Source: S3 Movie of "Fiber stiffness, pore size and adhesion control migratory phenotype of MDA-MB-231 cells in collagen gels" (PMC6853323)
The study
The authors embed MDA-MB-231 cells, an invasive human breast cancer line, in 3D rat tail collagen gels (1.85 mg/ml). They vary the gelation temperature to change the fibre network, add TGF-β in some experiments, and examine cell shape and migration.

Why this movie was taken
It is one of three example movies of single cells in an LT gel (kept on ice, then room temperature, then 37°C), each showing a cell of a different shape class, sorted by eye. The caption does not say whether TGF-β was present. Live spinning disk imaging, 63x objective, shown as a tilted 3D view in a single panel. Green is the cell, labelled with LifeAct for filamentous actin; red is labelled collagen (colours as in the paper's related figure). Thin coloured lines appear to be the cell's track, coloured by time as in the bar at lower right. 50 frames, 20 min apart; printed clock 0 to about 16 h 20 min. Scale bar 30 µm.

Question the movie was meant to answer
What shape does this cell take over time in the collagen network, and how, if at all, does it move?

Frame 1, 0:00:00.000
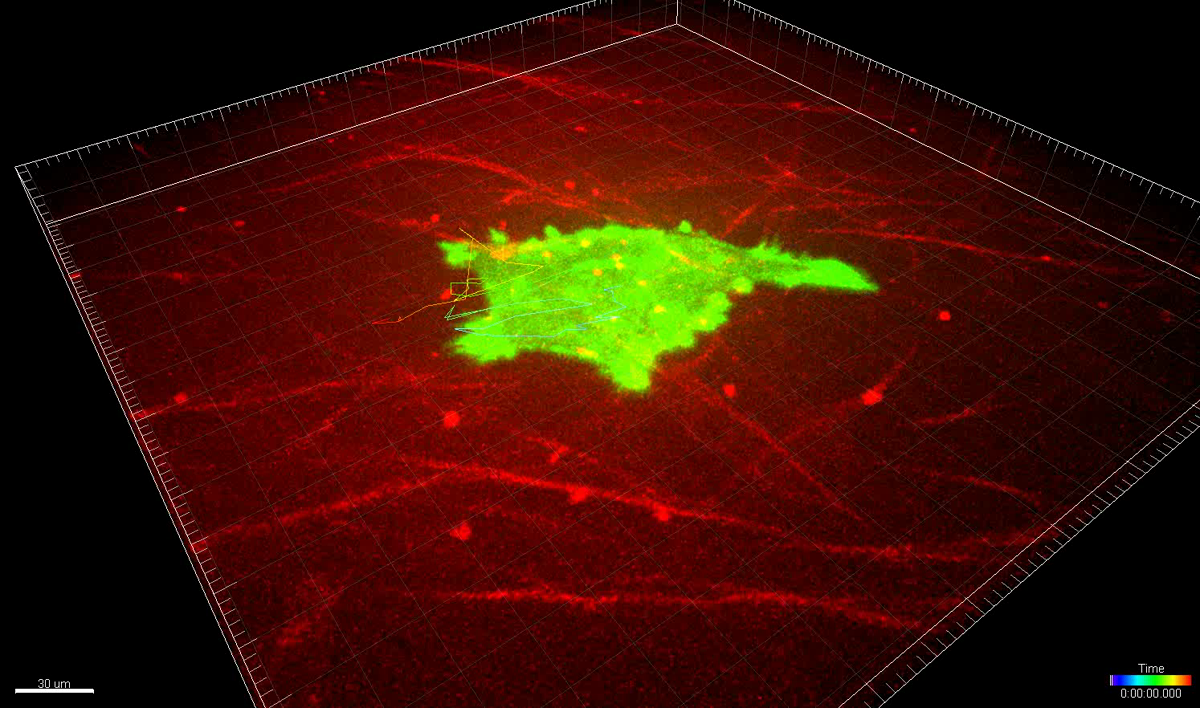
An invasive breast cancer cell sits in a collagen gel that it must grip, deform, squeeze through or digest to move. In mesenchymal migration generally, actin polymerisation pushes out protrusions, integrins anchor them to fibres, and actomyosin contraction pulls the body forward and releases the rear; cells with weaker adhesion can instead round up and bleb. Cooler gelation gives longer fibres and larger pores, and fewer blebbing MDA-MB-231 cells, in comparable gels (PMC8516896), so the movie asks what shape this network supports and whether it leads to travel.

The cell is already well spread and polygonal rather than round. LifeAct fills a broad body with several blunt corners and one long process, and the edges between corners are partly concave, as expected if tension acts between anchored points. With protrusions facing several ways, it has no obvious single front; the long process could be a leading arm or an unretracted tail. Small knobs along the margin may be short protrusions or blebs. Long collagen bundles surround the cell, some running close to its edge. Collagen spots overlapping the body could be aggregates above or below it, or internalised material.

The full track is already drawn. It starts at the middle of the cell, doubles back repeatedly and ends just beyond the side opposite the long process. It probably follows the cell's centroid, which growing or retracting arms can shift as much as true travel.

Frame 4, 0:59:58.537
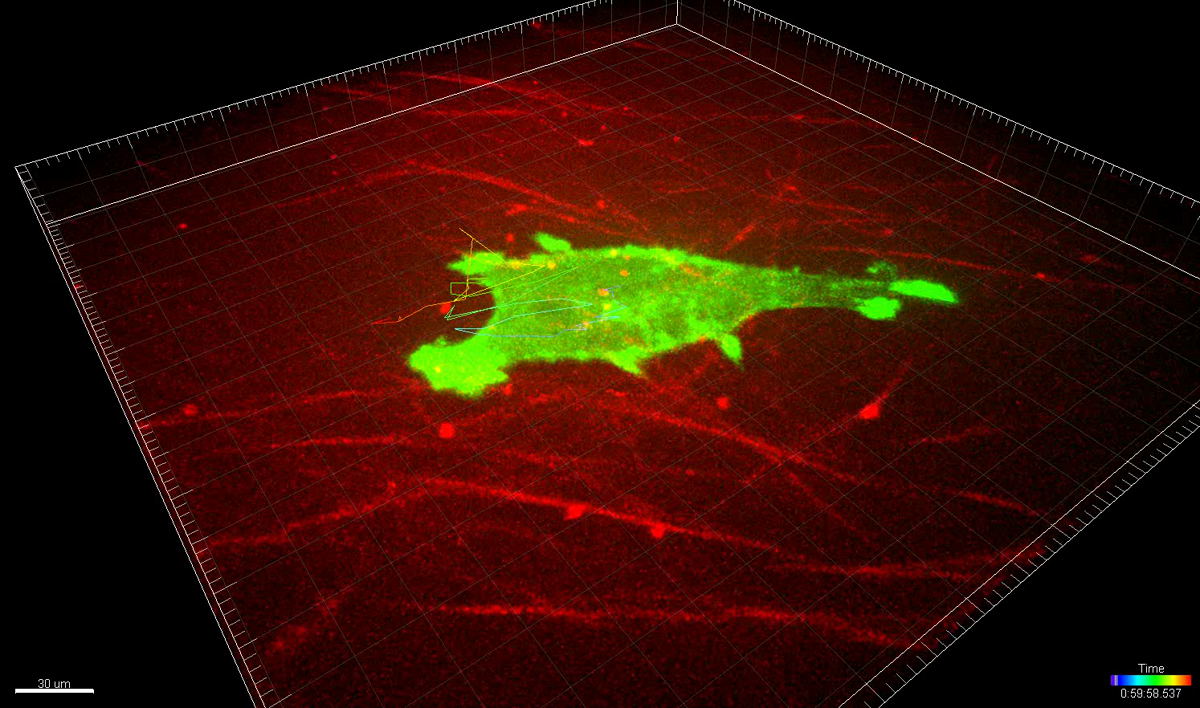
The cell is polarising along one axis, extending at both ends while its body stays roughly in place. The long process gains very roughly 30 µm, mostly in the last 40 minutes, and now ends in two LifeAct-rich tips on a thin, dimmer shaft. This growth favours an active arm over an unretracted tail, with actin probably assembling at the tips as they probe separate paths or fibres. At the opposite end, one corner enlarges into a broad, actin-rich lobe, with small reversals, while its neighbour reaches out and then withdraws.

Side protrusions prove less durable: the blunt flank corner shrinks, regrows and then leaves only short spikes. The body narrows, and its concave end deepens between the corners, consistent with anchored ends under actomyosin tension. Opposed pulling could explain why the body stays put, though adhesion and force are not visible. Collagen landmarks mostly shift together, so drift is likelier than local pulling by the cell.

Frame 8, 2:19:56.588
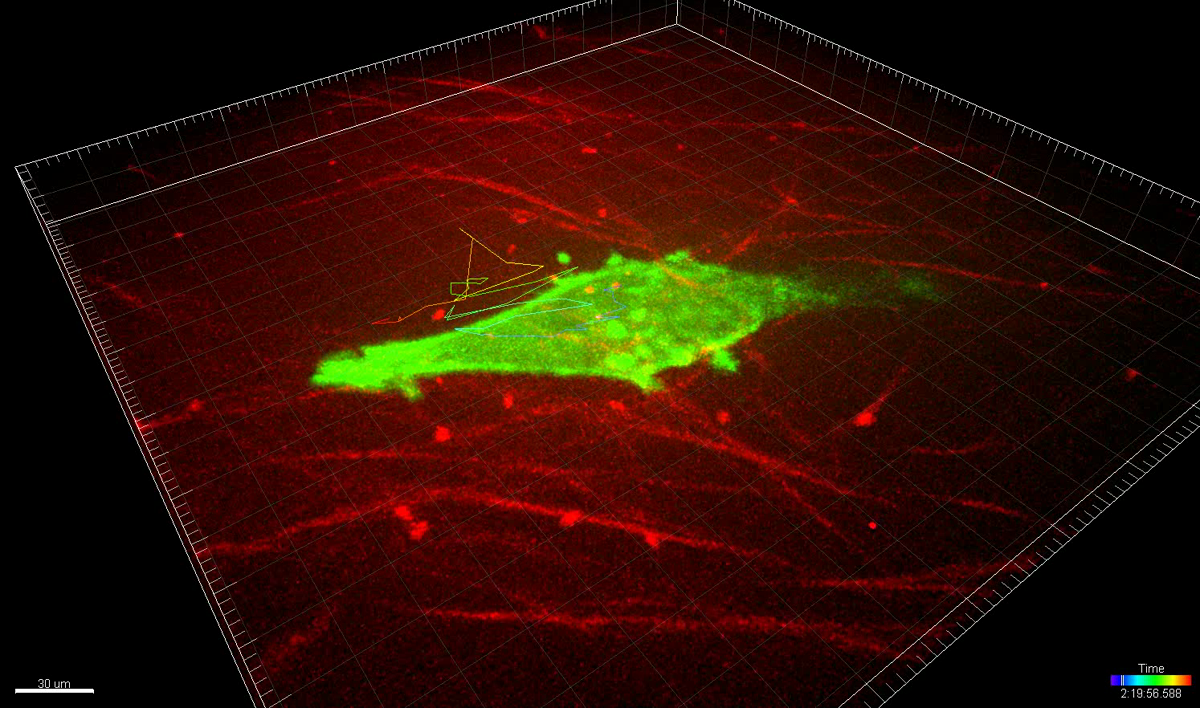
The cell is switching its dominant arm to the opposite end, turning from a multi-cornered shape into a tapered, roughly spindle-like one. The actin-rich lobe opposite the original long process lunges outward by very roughly 35 µm, mostly within one 20-minute step. It then partly retracts and re-extends, ending as a LifeAct-bright arm. The neighbouring corner withdraws as the lobe advances, erasing the concavity between them; one arm may be winning the competition for actin or adhesion.

The long process first loses its bright forked tips, briefly shortens into a splayed, ruffled end, then becomes a dim, diffuse extension. Its actin has probably thinned out, though it may also have moved out of focus, so full retraction is not established. A flank spike also extends and largely shrinks back.

The broad body barely travels, so this is mainly repolarisation. A LifeAct-positive dot stays beside the withdrawn margin, possibly a shed fragment or a tip on an unseen tether.

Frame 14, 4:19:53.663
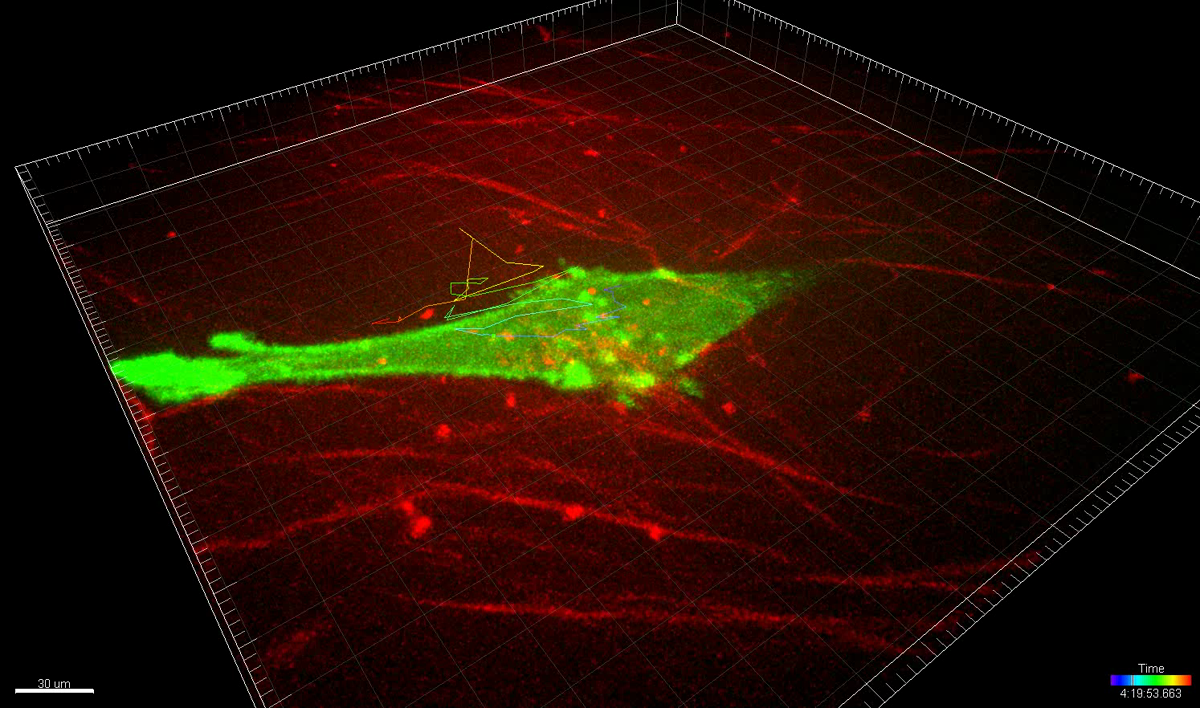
The cell drives its new dominant arm out very roughly 75 µm along the new axis. Growth is uneven. For the first 40 minutes or so the arm mainly explores, broadening and then splitting into two LifeAct-rich lobes with no net gain. One path then wins, and the extension follows over the next 80 minutes, averaging near 1 µm/min. Actin is concentrated in the swollen tip, while the shaft thins and shows brighter edges, fitting assembly at the tip and tension along the shaft. The arm runs close to a collagen bundle, so contact guidance is plausible. The tip now meets the edge of the imaged volume and may continue beyond it, with a small side lobe behind it.

The rear flank is also busy. Between about 2:40 and 3:40 actin-rich lobes spread over collagen bundles that cross beneath or above this corner; the collagen signal there brightens, and small discrete collagen spots multiply in the nearby cell. Bundles gathered, fragmented and taken up by the lobes would look like this, although collagen packed against the outside is not excluded.

The opposite, dim extension shortens overall, with flickers, leaving a tapered rear, and the broad rear half of the body draws in by very roughly 10–15 µm, so the body follows the arm only slightly. The isolated LifeAct dot dims abruptly at 4:00 and is nearly lost beside a renewed margin lobe.

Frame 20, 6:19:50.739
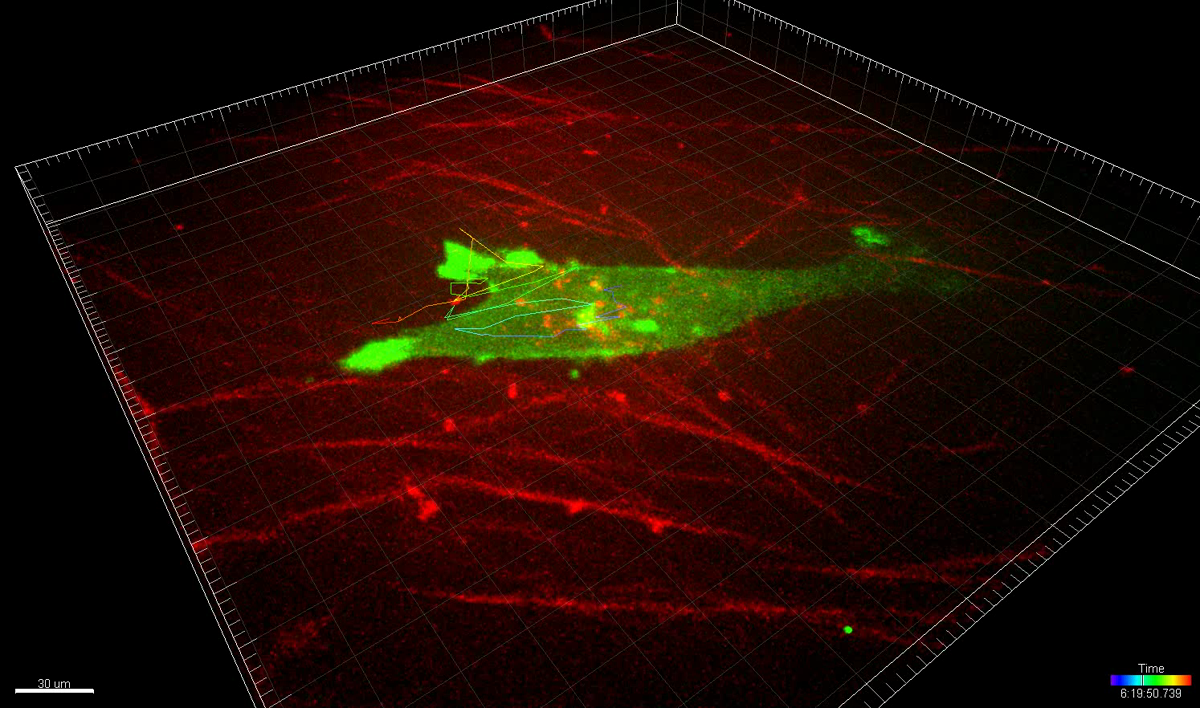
The cell abandons its long arm and re-extends at the opposite end. The arm first holds, pulling back slightly and then returning to the volume edge with a forked, LifeAct-rich tip at about 5:20. It loses roughly 25 µm over the next 40 minutes, then some 65 µm in the last 20, about 3 µm/min, leaving a short stump that is still LifeAct-bright. That slow-then-fast sequence suits tip adhesions giving way under actomyosin tension. Nearby collagen bundles show no obvious lasting displacement, so any grip was probably weak or elastic.

Meanwhile, broad actin-rich lobes appear along the shaft and vanish within 20–40 minutes, whereas those on the opposite flank persist and enlarge into two bright lobes. From about 5:40, a dim process regrows by very roughly 60 µm near the original arm's path, with a small LifeAct-rich tip. As a small flank lobe beside the lost arm's base withdraws at 5:20–5:40, it leaves a LifeAct-positive dot behind in the gel, possibly a shed fragment. The body scarcely travels: competing protrusions reshape the cell without carrying it far.

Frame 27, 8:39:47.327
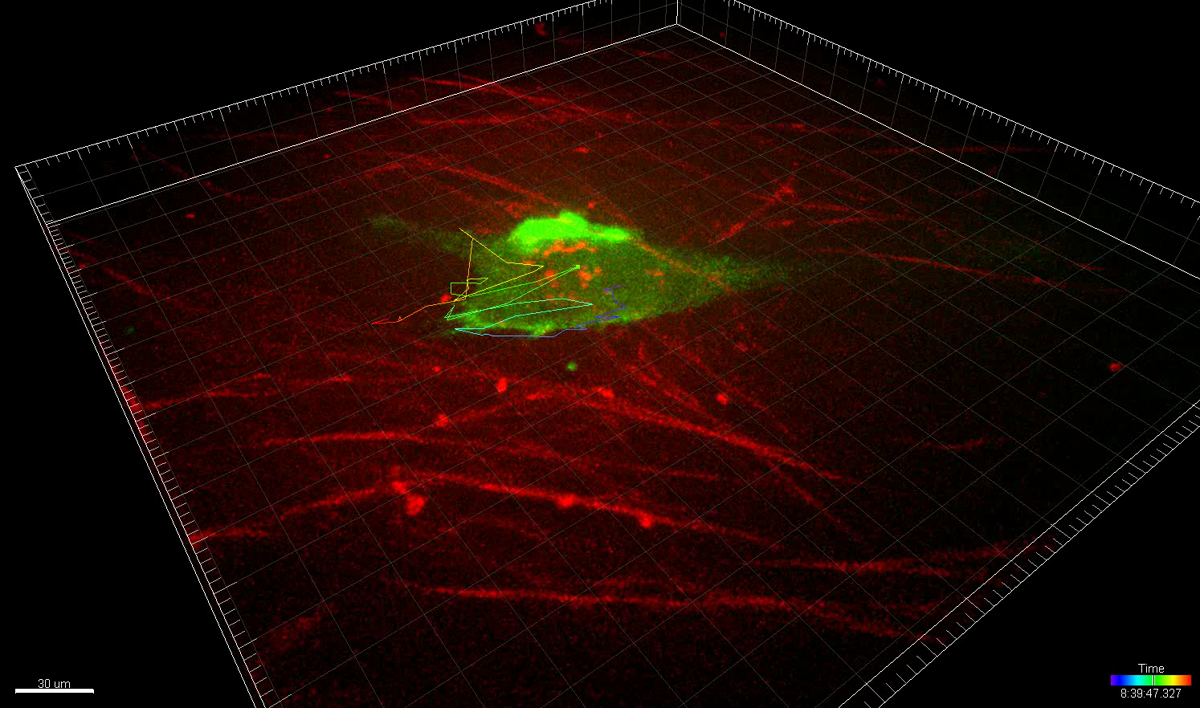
The cell repeats its reach-and-retreat cycle, rebuilding the abandoned arm from its LifeAct-bright stump and then losing it altogether. The arm grows very roughly 90 µm in an hour, with an actin-rich, many-lobed tip, and holds at the volume edge until about 8:00. It then shortens by some 45 µm, and the rest collapses into the body by 8:40, at about 4 µm/min. A collagen strand beside the tip bends inward by very roughly 5–8 µm while the arm is out and relaxes once it is lost, suggesting elastic pulling.

During the hold, broad lobes appear progressively closer to the body, either ruffles travelling rearward or new ones forming; the last is gone by 8:40. From about 7:20 the corner next to the arm also puts out a thin process, which stays out while the main arm is full length and becomes faint by 8:40. The opposite process fades and shortens, leaving a compact, tapered body with a strong actin-rich lobe on its other flank. Actin assembly has probably been redistributed there.

The broad rear now lies very roughly 20–30 µm nearer the arm's side than at 2:20, so the body is creeping, but far less than the arm moves. The collapse alone throws the cell's centroid back by nearly 50 µm between 8:00 and 8:40, so the track's mid-time loops mostly record arms growing and collapsing.

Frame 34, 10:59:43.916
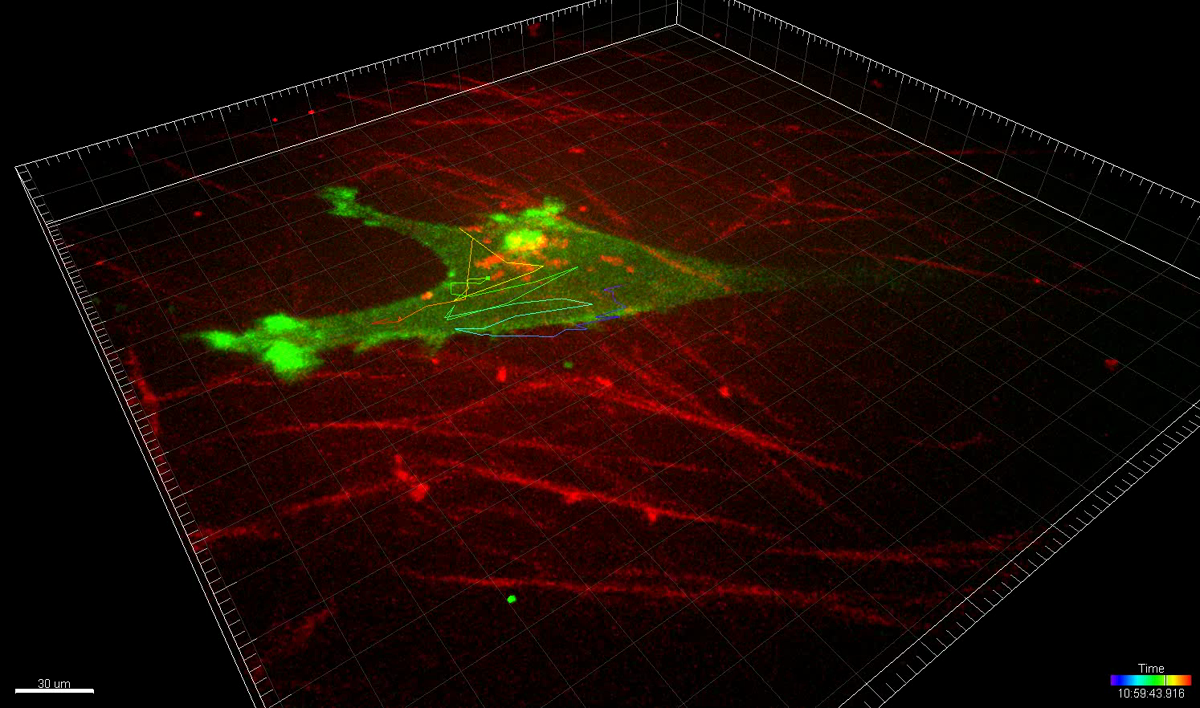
The cell starts another cycle on the old path, now with two arms competing on the same side. By 9:00 its actin-rich flank lobe has gone and LifeAct brightens in the new protrusions, suggesting that assembly has been redistributed. The main arm regrows at very roughly 3 µm/min until 9:20, with lobes along its distal half. By 10:00 it is at the volume edge as a thin shaft with actin concentrated in the tip, then retreats nearly 40 µm by 11:00 without collapsing.

The neighbouring corner extends at 9:00, withdraws as the main arm lengthens, then regrows into a thin process as that arm shortens. This seesaw suggests competition for actin, membrane or adhesion. The smooth concave edge between the arms fits tension between anchored tips. A collagen strand near the main tip bends inward again and only partly relaxes, strengthening the case for pulling.

The flank lobe returns and overlies a growing cluster of collagen spots. The area of bright collagen spots within the cell outline nearly doubles over this interval although the labelled gel itself is dimming, and they rearrange while most outside bundles hold position. That favours uptake over chance overlap; MDA-MB-231 cells on collagen I are known to internalise it, largely by macropinocytosis (PMC10791009). The tapered body creeps forward only a few micrometres.

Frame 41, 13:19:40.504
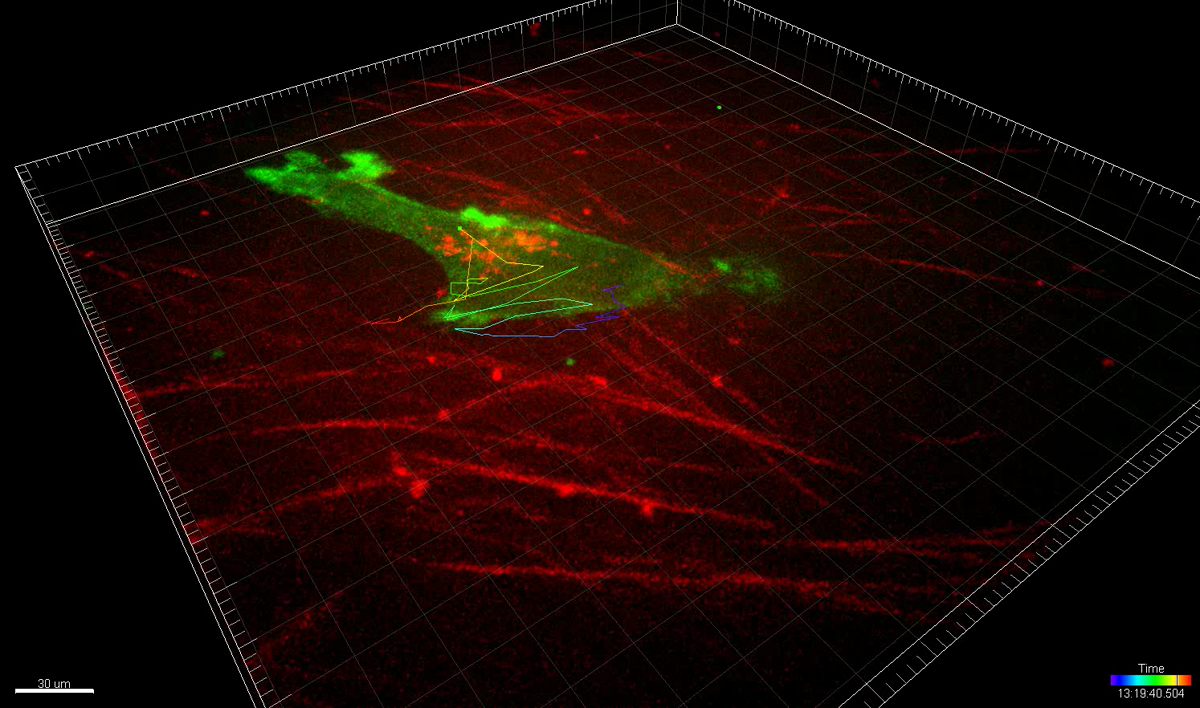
The cell now switches its dominant arm from the old path to the neighbouring one, after another full reach. By 11:40 the main arm is back near the volume edge. At 12:00 it is a thick, LifeAct-studded shaft, while its neighbour has shrunk to a stub. By 12:40 the main arm has collapsed, losing very roughly 130 µm in 40 minutes, and the neighbour has regrown, a second reversal that strengthens the seesaw idea. Actin-rich lobes reappear at the lost arm's base at 13:00 but fade within 20 minutes as the neighbour thickens and its tip branches.

The collagen strand near the old tip recoils outward while distant bundles hold, supporting elastic pulling by the arm. A faint LifeAct spot remains on the vacated path, perhaps a membrane fragment torn off. The dot left beside the flank at about 5:40 likewise stays fixed in the gel as the margin comes and goes, so it too is probably shed material rather than a tethered tip.

The opposite process shortens to a blunt, weakly actin-rich end, and the tapered rear of the body draws forward by very roughly 10–15 µm. Slow travel is therefore adding up, although it is small beside the swings of the arms.

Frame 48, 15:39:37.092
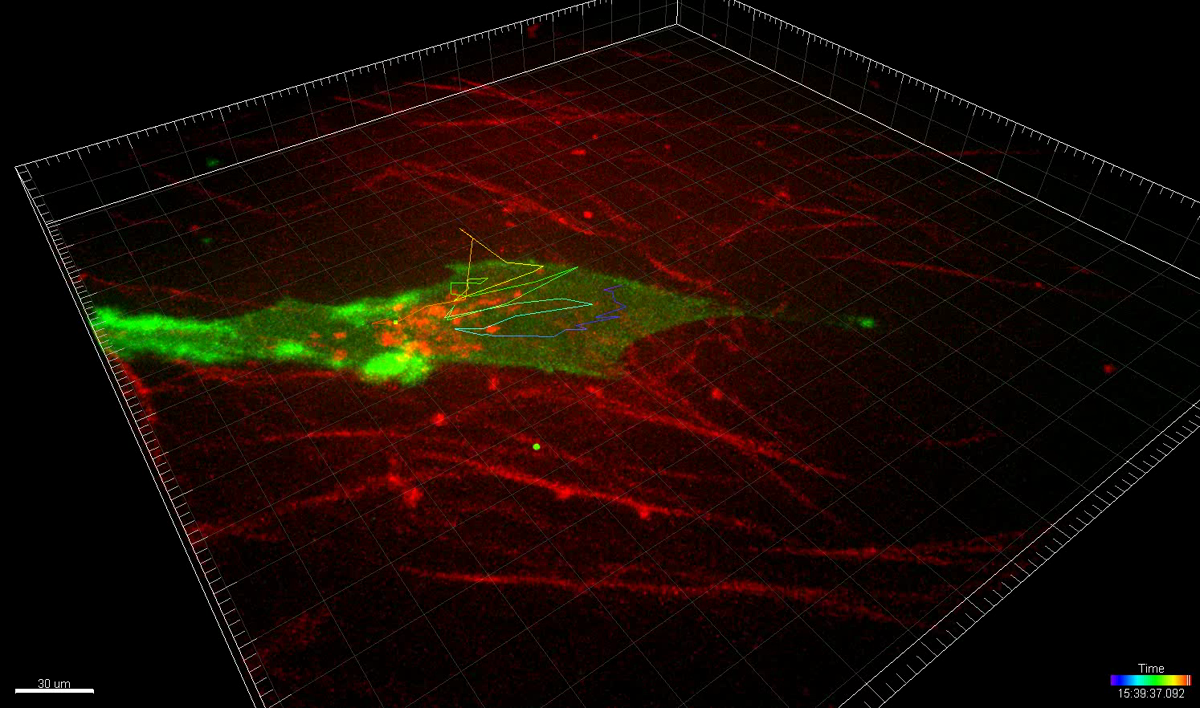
The cell returns to its old main path. At 13:40 the neighbouring arm is thinner while an actin-rich knob swells at the lost arm's base. By 14:00 the neighbour has pulled back very roughly 45 µm and the knob has become a broad, many-lobed front: a third reversal, strengthening the seesaw idea. The main arm reaches the volume edge by 14:40 and holds there for at least an hour, thick and LifeAct-rich toward its end, while the neighbour dwindles to a corner.

The cell's contents follow: the cluster of collagen spots shifts very roughly 40 µm toward this arm and some spots enter its shaft, though outside bundles move little. They are therefore probably internalised or surface-bound material carried by cytoplasm moving forward. A collagen strand that had lain across the flank now lies outside the cell, so the broad body has moved off it. The narrow rear end itself holds position in this interval, trailing a thin process with a LifeAct-bright tip. Strands beside the rear flank corner curve at 14:20 and 15:40 but not throughout, as if pulled intermittently there. Flank lobes still come and go.

